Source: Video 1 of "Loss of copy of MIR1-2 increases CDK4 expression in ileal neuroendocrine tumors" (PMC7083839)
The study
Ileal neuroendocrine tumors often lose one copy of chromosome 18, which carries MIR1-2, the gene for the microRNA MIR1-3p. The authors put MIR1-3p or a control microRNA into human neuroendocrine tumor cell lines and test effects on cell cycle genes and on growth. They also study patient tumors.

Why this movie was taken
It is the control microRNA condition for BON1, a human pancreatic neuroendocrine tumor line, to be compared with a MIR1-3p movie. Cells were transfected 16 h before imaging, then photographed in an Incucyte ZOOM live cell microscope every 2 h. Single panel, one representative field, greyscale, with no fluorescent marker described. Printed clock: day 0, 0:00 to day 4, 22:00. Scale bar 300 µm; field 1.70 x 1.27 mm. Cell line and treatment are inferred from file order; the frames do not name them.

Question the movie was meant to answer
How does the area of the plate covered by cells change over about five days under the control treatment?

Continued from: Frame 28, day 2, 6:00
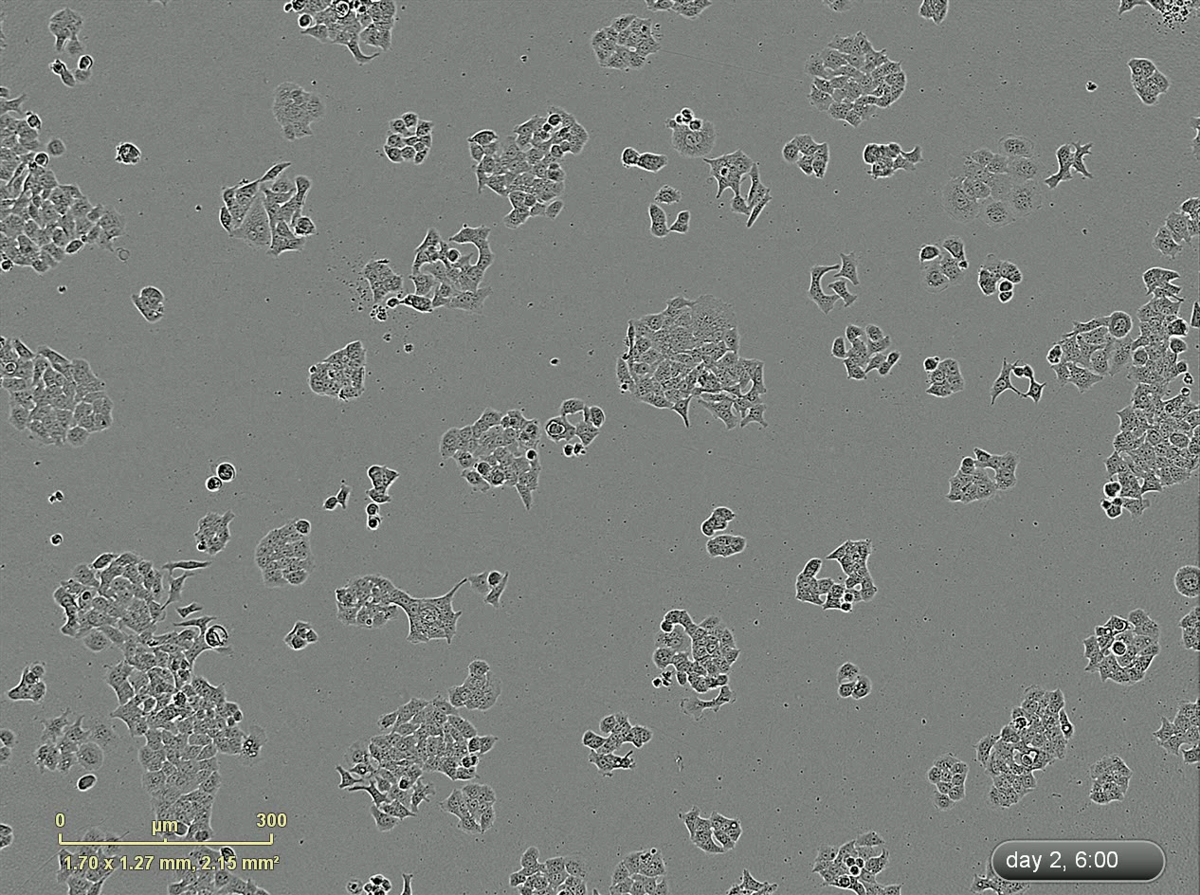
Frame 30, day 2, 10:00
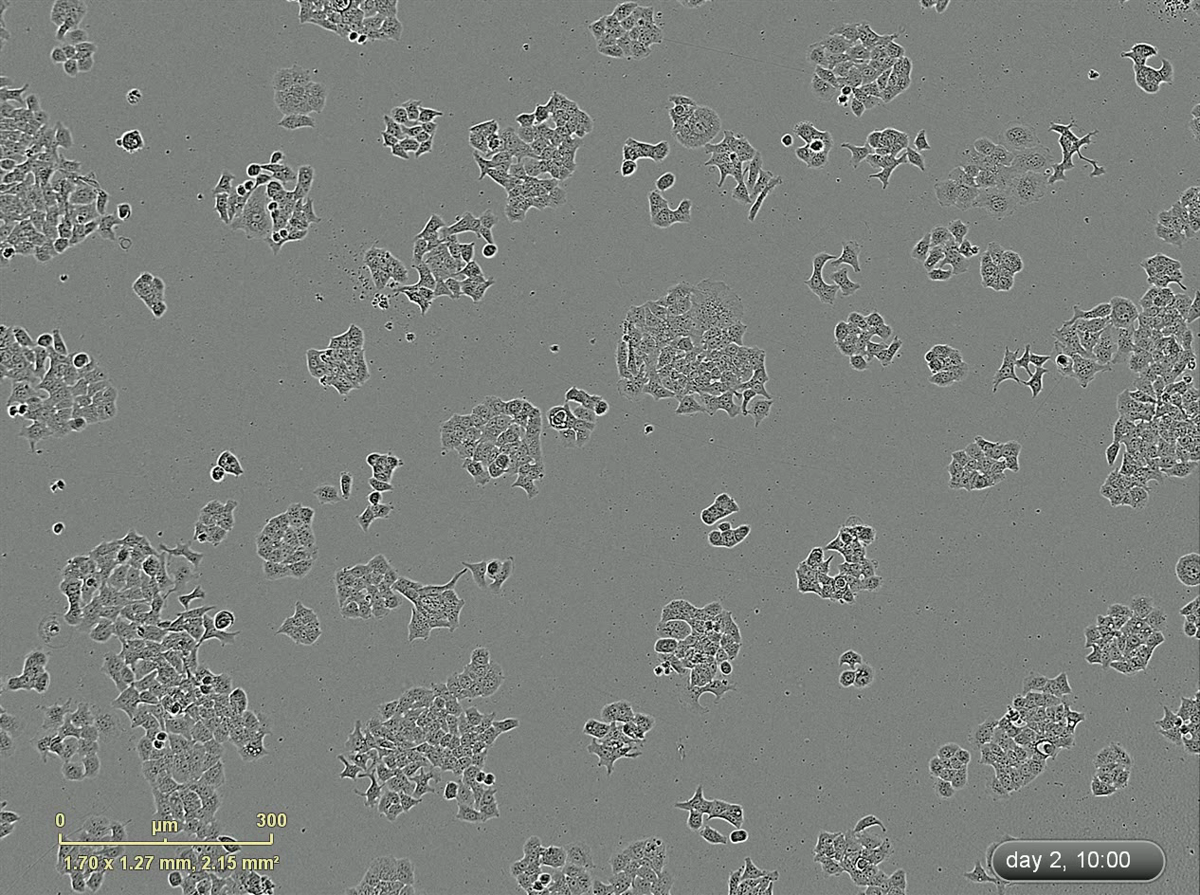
Divisions are finishing in some islands while beginning in others, so the sheet keeps cycling between rounding and spreading, and covered area climbs to about 29 percent. Several compact groups flattened within two hours, including the small cluster right of the lower-left patch and one upper right of centre that became star-shaped. The small lower-right island also flattened over its central rounded cell. Rebuilt adhesions and protrusion probably explain gains this fast. Conversely, the flat island at the left edge developed several rounded cells and internal gaps, probably a new round of mitosis.

Right of centre, the C-shaped island has narrowed its wide notch and nearly filled a smaller second hole, though the notch remains open. The tapered arm now reaches the small group above, but the two remain distinct, so contact has not yet become broad fusion.

The persistently round cell, at about 52 h, looks smaller but is still undivided. A faint ringed body beside the lower-left patch may be a detached, dying cell above the focal plane.

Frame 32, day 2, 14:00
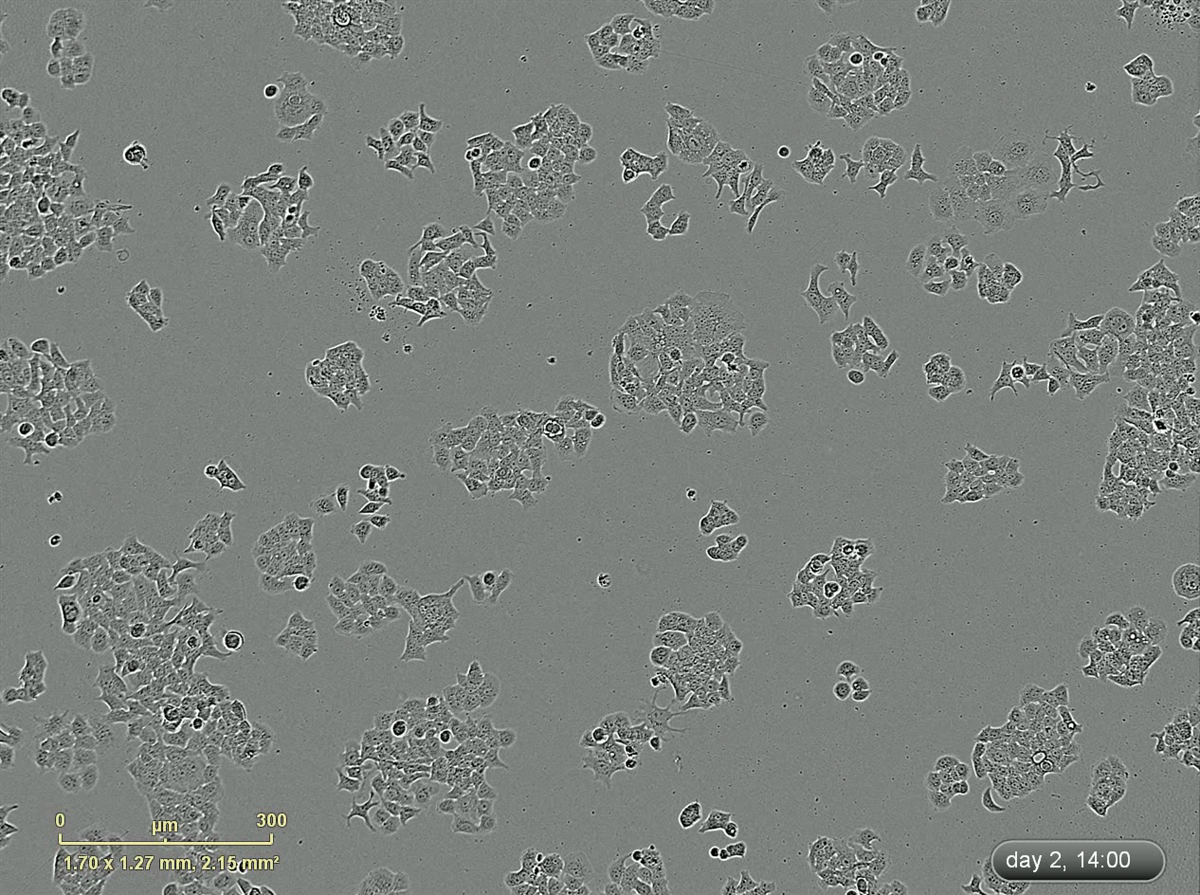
Division continues in short, local bursts, and daughters respread quickly enough that covered area rises to about 31 percent. The compact island well right of the central one was flat at 10 h, had several rounded cells at 12 h and was flat again by 14 h, the timing expected of mitosis followed by renewed adhesion. Cells along the left flank of the lower-left patch did the same, leaving that patch more continuous. Most rounded cells in the left-edge island have also flattened, supporting a division round there.

Neighbouring groups keep fusing: the large island left of the centre has joined broadly with its small companion, and a thin, star-shaped cell now spans the gap between two lower-centre groups, probably by protrusion. The central island has reopened small gaps.

The faint ringed body is gone, and similar bodies appeared elsewhere at 12 and 14 h, consistent with floating dead cells. The persistently round cell remains undivided at about 56 h.

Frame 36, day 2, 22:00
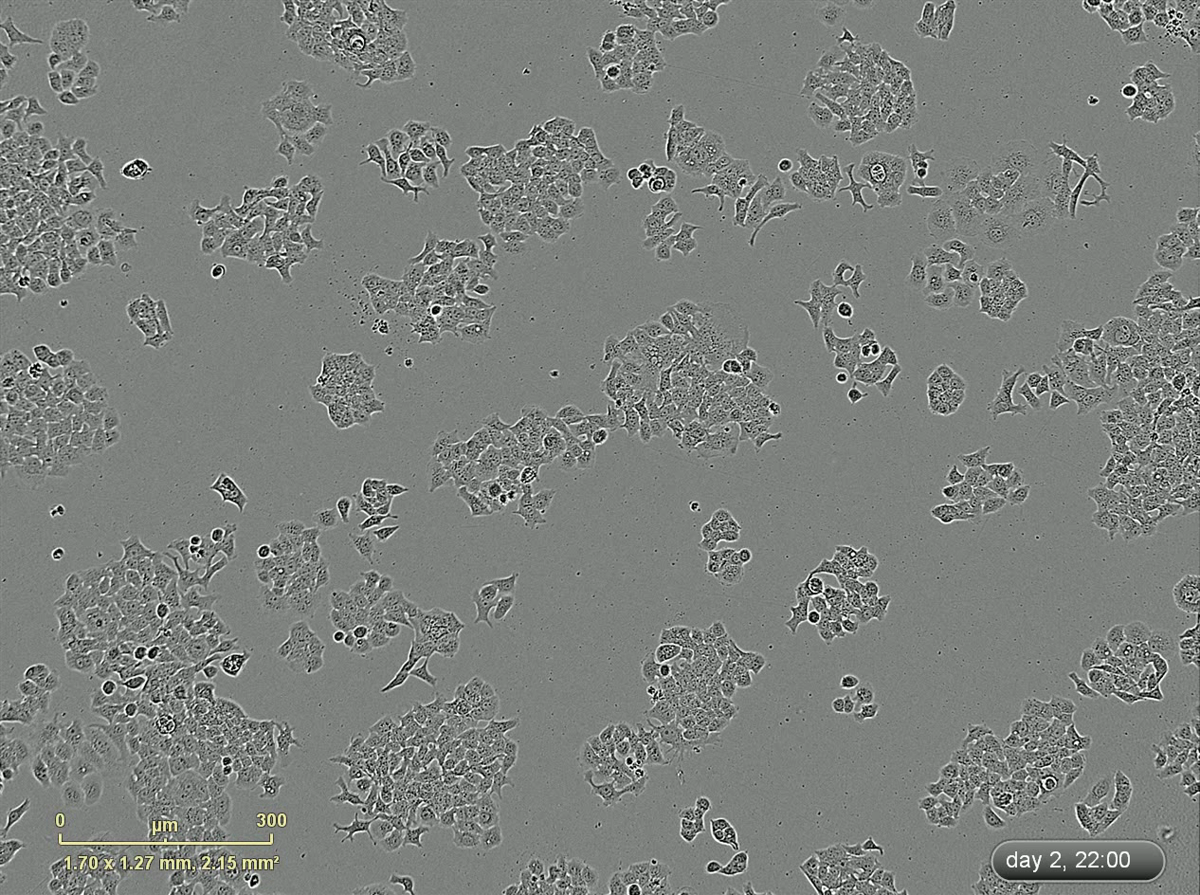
Growth continues by local division, and the islands are now consolidating into larger sheets, lifting covered area to about 38 percent. The central island has joined its large left-hand neighbour after the cells between them rounded and respread. The lower-right island has likewise absorbed its small companion, and the two lower-centre groups now abut broadly where the star-shaped cell bridged them. Dividing cells and spreading margins probably bring edges together for cadherin adhesion to seal.

The tapered arm made only transient contact: cells at its base rounded by 16 h, the arm withdrew, and the island instead extended spindle-shaped cells in the opposite direction.

The persistently round cell finally lost its smooth outline between 14 and 18 h and is now angular and vesicle-filled. Its partial spreading argues against simple death, but division is not clear. Within the lower-left patch, a bright rounded cell became a persistent mottled rosette, probably blebbing and dying. Such losses remain small beside the gains.

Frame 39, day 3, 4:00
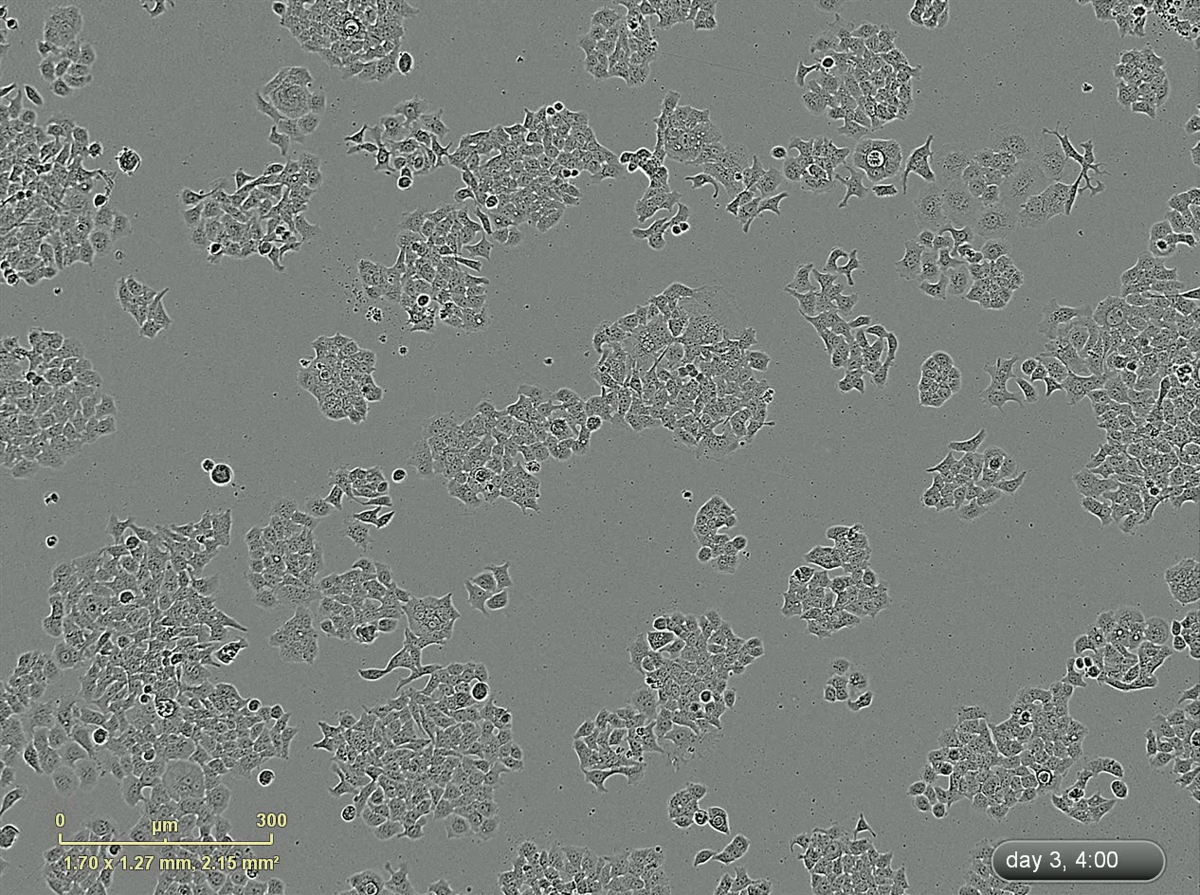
Division and spreading keep extending the sheets, and fusion is linking them across wider distances, raising covered area to about 43 percent. The compact island well right of the centre shows the usual cycle: several cells rounded at 0 h and were flat again by 2 h, as expected for mitosis followed by renewed adhesion. In the two groups above it, rounded cells likewise respread, and the groups became one chain. The upper central island has joined the group below it, and the spindle-shaped cells beyond the lower-left patch now reach the island beneath them, though broad fusion is not yet clear.

The small leaf-shaped island at the lower right stayed flat until 0 h, then rounded and opened into a C by 2 h, probably retracting as its cells divided.

An angular, vesicle-filled small group left of centre suddenly became two unequal round bodies at 4 h; division or death could explain this. The mottled rosette persists, so visible losses remain few.

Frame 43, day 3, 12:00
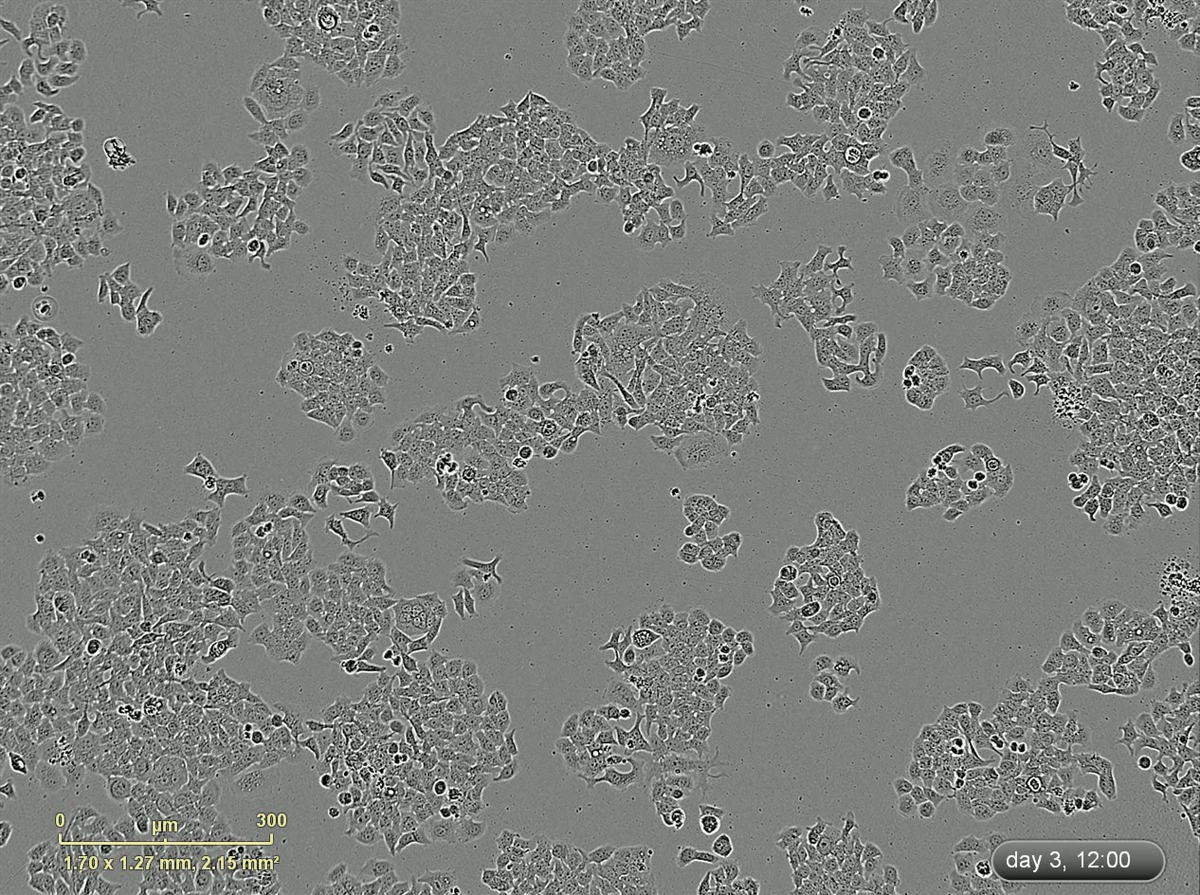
The sheets keep expanding by division and fusion, lifting covered area to about 51 percent, while cell death becomes more visible. The lower-left patch has met the island on its right through spindle-shaped edge cells, and the two groups above have flattened together. The upper central island has joined its star-shaped left neighbour, and the C-shaped island at the lower right has been absorbed by the larger one. Protruding margins probably make first contact before adhesions seal.

The two round bodies left of centre had spread into angular, joined cells by 6 h and stayed spread, so division or temporary rounding now fits better than death. The island well right of centre rounded at 10 h and opened into a ring, probably another division burst.

Meanwhile, cells inside the lower-left patch and at the large right-hand sheet's margin became speckled clusters, probably apoptotic fragments. In the upper-left gap, a compact single cell that has stayed undivided since day 0 is now irregular and blebbed, probably dying. With about half the plate still bare, crowding across the whole plate is an unlikely cause; local stress inside dense islands is possible for the first two.

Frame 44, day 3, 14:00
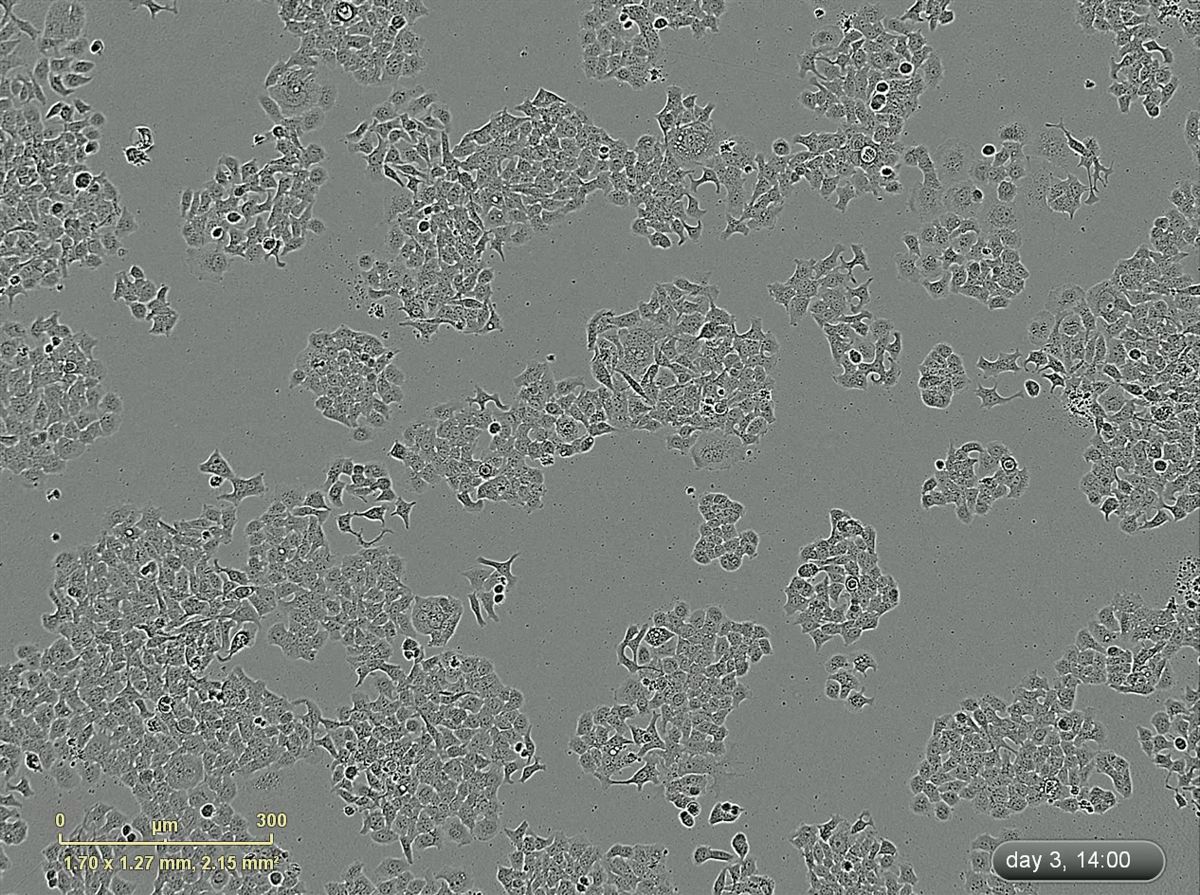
The latest division burst is finishing, and respreading daughters are repairing the gaps it opened, as cells come to occupy about 53 percent of the field. The ring-shaped island well right of centre has flattened and filled its hole within two hours. The small island above it and the bright cluster in the central sheet's left arm have also flattened, which supports mitosis over death. The next burst is probably starting in the island just below, where several cells have rounded around a new gap.

In the lower-left quarter, rounded and spindle-shaped cells beside the broad flat cell have spread into an arched edge that meets the island beneath, enclosing a bay of bare plate of about 0.01 mm². That broad cell holds several round, nucleus-like bodies, so it may be multinucleate after failed cytokinesis.

The speckled cluster inside the lower-left patch has faded, probably as neighbours cleared or covered fragments. The compact cell in the upper-left gap has broken into irregular pieces, which supports death there.

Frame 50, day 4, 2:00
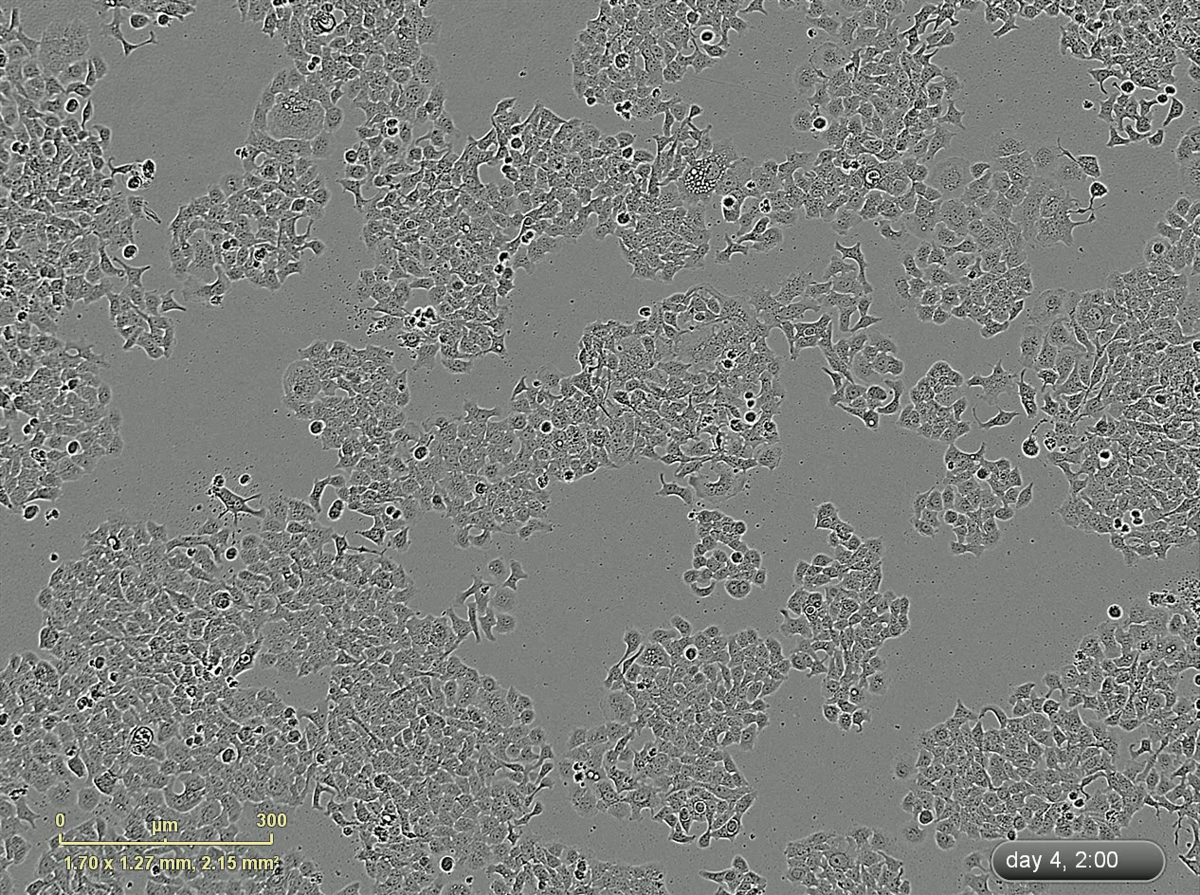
The sheets are now merging into large continuous fields by division, respreading and fusion, so cells cover about two thirds of the plate. In the lower-left quarter, rounded cells scattered through the dense patch had largely given way to flat ones by 2 h, and advancing margins reduced the enclosed bay to little more than a third of its earlier area. The rounded island left of centre has joined the central sheet, which now also touches the group on its right; the protruding edges probably then seal by adhesion.

Death accompanies this growth. One of two angular cells above the lower-left patch broke into small bodies by 18 h, probably apoptosis, while its star-shaped neighbour persists among the debris. The broad, possibly multinucleate cell was replaced at 22 h by bright bodies, and smaller flat cells occupied its place two hours later; death with neighbours filling in, or an abnormal division, would fit. Another large cell in the upper central sheet has become foamy with vacuoles, suggesting stress. Gains still outpace losses, with no sign of a growth plateau.

